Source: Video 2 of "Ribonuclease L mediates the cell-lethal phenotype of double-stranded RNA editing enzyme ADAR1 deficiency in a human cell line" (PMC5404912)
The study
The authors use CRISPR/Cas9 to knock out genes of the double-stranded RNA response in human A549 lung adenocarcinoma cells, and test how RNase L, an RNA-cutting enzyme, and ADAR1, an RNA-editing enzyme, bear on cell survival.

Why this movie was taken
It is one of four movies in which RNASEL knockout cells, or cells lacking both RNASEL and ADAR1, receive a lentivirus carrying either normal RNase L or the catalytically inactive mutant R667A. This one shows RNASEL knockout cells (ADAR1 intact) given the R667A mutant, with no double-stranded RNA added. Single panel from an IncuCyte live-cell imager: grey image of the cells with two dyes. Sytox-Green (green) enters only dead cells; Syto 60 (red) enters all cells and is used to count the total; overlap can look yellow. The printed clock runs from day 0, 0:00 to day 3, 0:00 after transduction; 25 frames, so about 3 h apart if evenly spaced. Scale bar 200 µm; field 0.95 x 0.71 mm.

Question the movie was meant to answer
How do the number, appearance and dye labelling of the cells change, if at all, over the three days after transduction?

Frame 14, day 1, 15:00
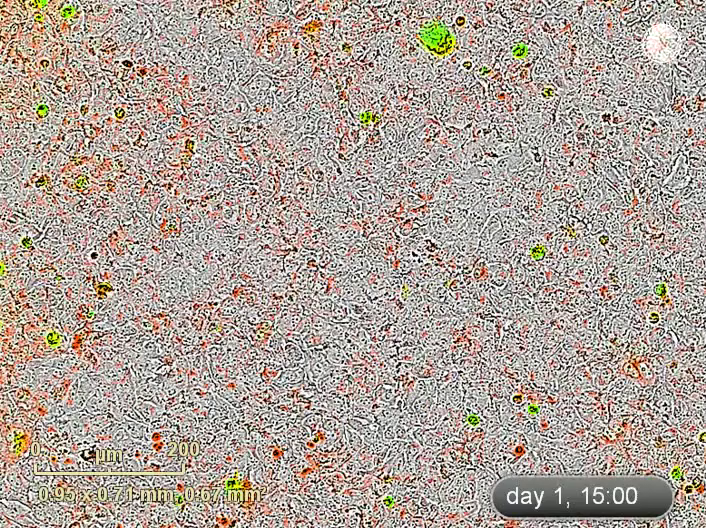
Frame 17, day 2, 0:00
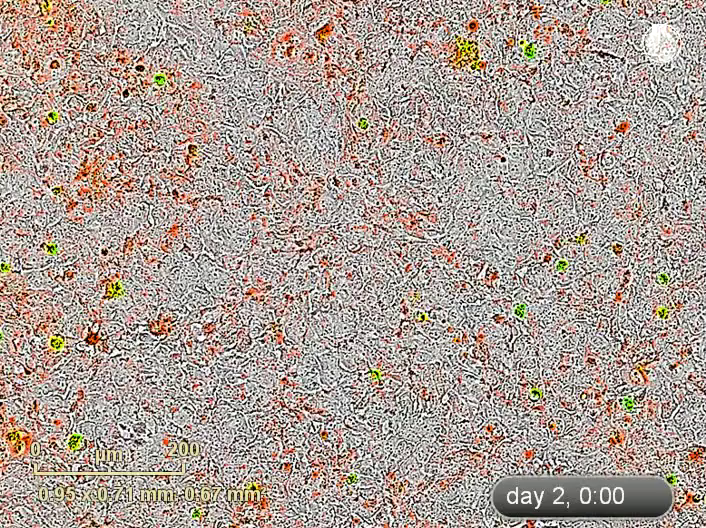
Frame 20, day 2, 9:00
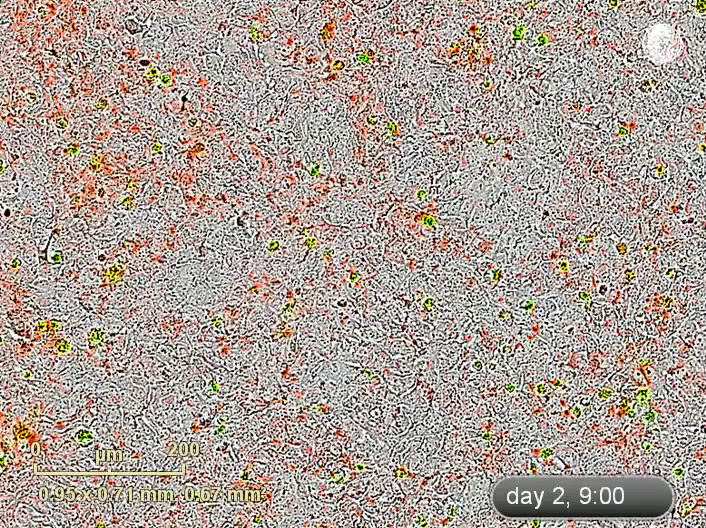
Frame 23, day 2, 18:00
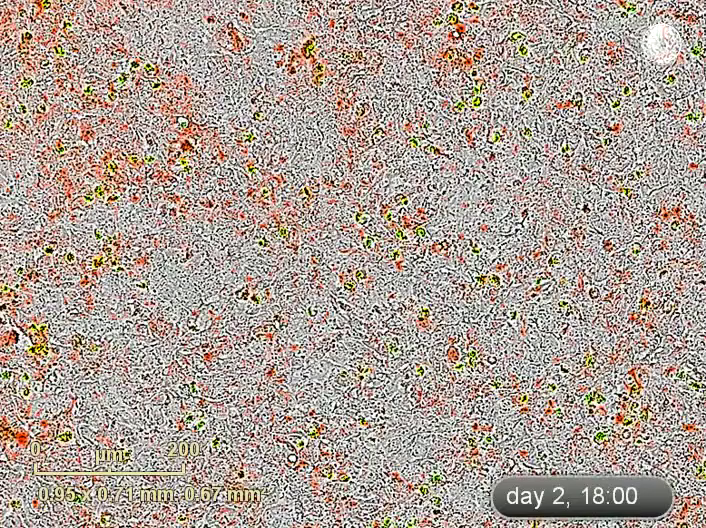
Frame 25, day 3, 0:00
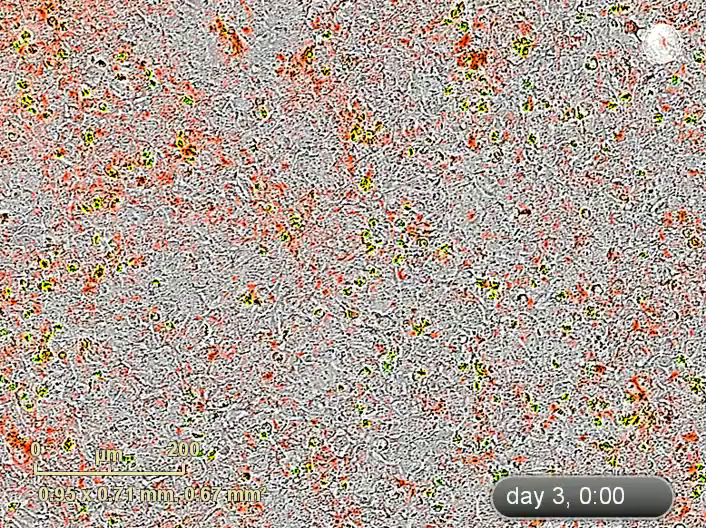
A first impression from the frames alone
The living sheet splits into lasting domains: Syto 60-poor islands with few corpses beside Syto 60-rich areas with many. Seen: from about 36 h a pale patch roughly 80-100 µm wide stays in nearly the same place relative to its neighbours until 72 h. Sytox-Green bodies rarely fall inside it, although they become common around it after 48 h. A hint of the patch is visible by 18-24 h. The upper-left area keeps more Syto 60 and gathers corpses. Inference: the islands could be clones or local states with stronger dye efflux, flatter or larger cells, lower crowding or lower stress. The notes treat dye loss as general and late death as scattered. If dye retention and death go together, either dye load is toxic locally or crowding drives both. Thickness and focus could also make a patch look pale, and the left side has uneven background.

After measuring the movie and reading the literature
Late deaths favour dye-rich patches of the sheet
In one field each of two films of RNase L-knockout lung cancer cells, areas that hold more of a red cell dye at 30-42 hours later contain about twice as many dead cells as paler areas, but a third film does not clearly show this and the cause is untested.

Nuclear counts, dye-free wells, lineage marks and tracking of single deaths are what the claim needs, and none can be had from these movies. What can be measured is where the dye and the corpses lie.

The sheet in Video 2 does become patchy in Syto 60. With corpses masked and the uneven background removed, the pattern is almost unrelated to the first frames, forms by about 30 h and then fades slowly: frame 16 correlates with frame 25 at 0.55. Movies do not share the pattern, so it is not the optics. The pale island left of centre is there from frame 13 to 25 with 0-1 corpses inside, but fewer than two were expected, so it proves nothing alone.

Across the field, red level at 30-42 h predicts where Sytox-positive bodies lie at 72 h: 11 of 115 in the palest fifth, 37 in the reddest. The bias survives other colour rules, the right side alone and removal of ground near earlier corpses at frames 23 and 25, but not frame 20. Colour-blind detection agrees only at 72 h. Pale places are not free of death: chosen from the early map alone, 5 of 8 pale discs hold a corpse at the end, against 7 of 8 red ones, and only 3 of 8 remain among the palest tenth. "Lasting domains" is too strong.

Of the three other movies, Video 1 repeats the link (same knockout, normal RNase L; 1 of 8 pale and 8 of 8 red discs occupied). Video 4 has lasting patches but mostly no significant link. Video 3 loses its sheet. One field per condition cannot tie the difference to ADAR1.

Cause is inference. Packing is the most ordinary: the island looks flat, and texture measured off the red pixels follows dye and predicts corpses in Videos 2 and 1. But texture adds nothing once dye is known, while dye still adds to texture, so packing is favoured only narrowly. Earlier corpses also predict later red in Videos 2 and 1, which fits debris or dying cells feeding the red signal. Dye harm is weakened because the earliest, brightest map hardly predicts death. Efflux and clones are untested.

The paper averages survival over wells; its Fig 4c shows mock knockout wells also decline late, so the mutant is not required. Nothing spatial was found there. The nearest paper opened shows crowded epithelial cells with least energy being shed to die. What remains new is a modest correlation in two fields.

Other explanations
1. Red patches include debris, dying cells or engulfed remains, so red reports death already under way, or dead cells cluster for their own reasons: about 25%. For: f11-16 corpses predict later red beyond earlier red in Videos 2 (p=0.040) and 1 (p=0.005), not Video 4 (p=0.73); red correlates with old corpse density (0.37, 0.44, 0.24). Against: red still predicts after regressing on old corpse density (log rate per SD 0.31 and 0.33, shift-null SD 0.07; Video 4 0.04) and after removing ground near old corpses.
2. Dye retained per cell with local dye harm, or a stress state shared by dye and death: about 17%. For: red adds to texture; SYTO 13, a related dye, kills cultured neurons within 3 h. Against: the earliest and brightest dye map (f3-6) predicts f25 corpses weakly in Video 2 (p=0.023) and not in Videos 1 or 4 (p=0.52, 0.67). No dye-free well exists in the movies.
3. Clones or inherited states (efflux, flat shape): about 10%. For: patches last about a day. Against: little relation to the f4 map (0.24, 0.09, -0.10). No lineage or efflux test is possible here.
4. Artefact (static glow, focus, sharpening, colour rule): about 8%. Against: no correlation between movies, maps swapped between movies give 0.474-0.529, right-side-only and colour-rule tests hold. For: the colour-blind detector agrees only at f25 in Video 2.
Corpses drifting into rough areas is not excluded and would fit the first explanation or rival 1.

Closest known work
Nearest: PMC12571905 (opened in passages). Crowded epithelial cells with least energy and membrane potential are extruded and then die. Same: death linked to local crowding. Differs: MDCK cells, density and voltage measured; no Syto 60 or A549. What is left as new is only the spatial link between Syto 60 level and later corpses in two RNASEL KO A549 fields.
PMC7619646 (opened in passages): airway constriction causes crowding-driven extrusion. Same principle; imposed crowding in tissue.
PMC3599614 (opened in passages): SYTO 13 toxic to neurons in time-lapse; different dye and cells, not spatial.
PMC2361447 (opened in passages): Hoechst-effluxing cells rise from 0.47 to 4.53% at confluence; flow cytometry, no link to death in place.
PMC5113006 (not opened, search opening only): cell-to-cell dye kinetics in the side population assay.
Searches in checks found no closer paper; the search covers titles and abstracts only.

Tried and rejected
Fixed left-hand glow as the cause: rejected. Discs from the time-averaged f13-25 map gave a starker contrast in Video 2 (2 corpses in pale, 23 in red at f25), but that choice overlaps the outcome; discs from f11-15 alone give 5 and 15, and these are the ones I keep. A first new-corpse test found no effect in Video 2 (0.419, 0.471, 0.491) and little in Video 1; its null was unmatched because ground near old corpses was dropped only for the corpses. The matched version restores the effect except at f20 in Video 2. Following cells: texture match too weak. Density by nuclei: not possible. Checks (no output) and 12 (error) gave nothing.

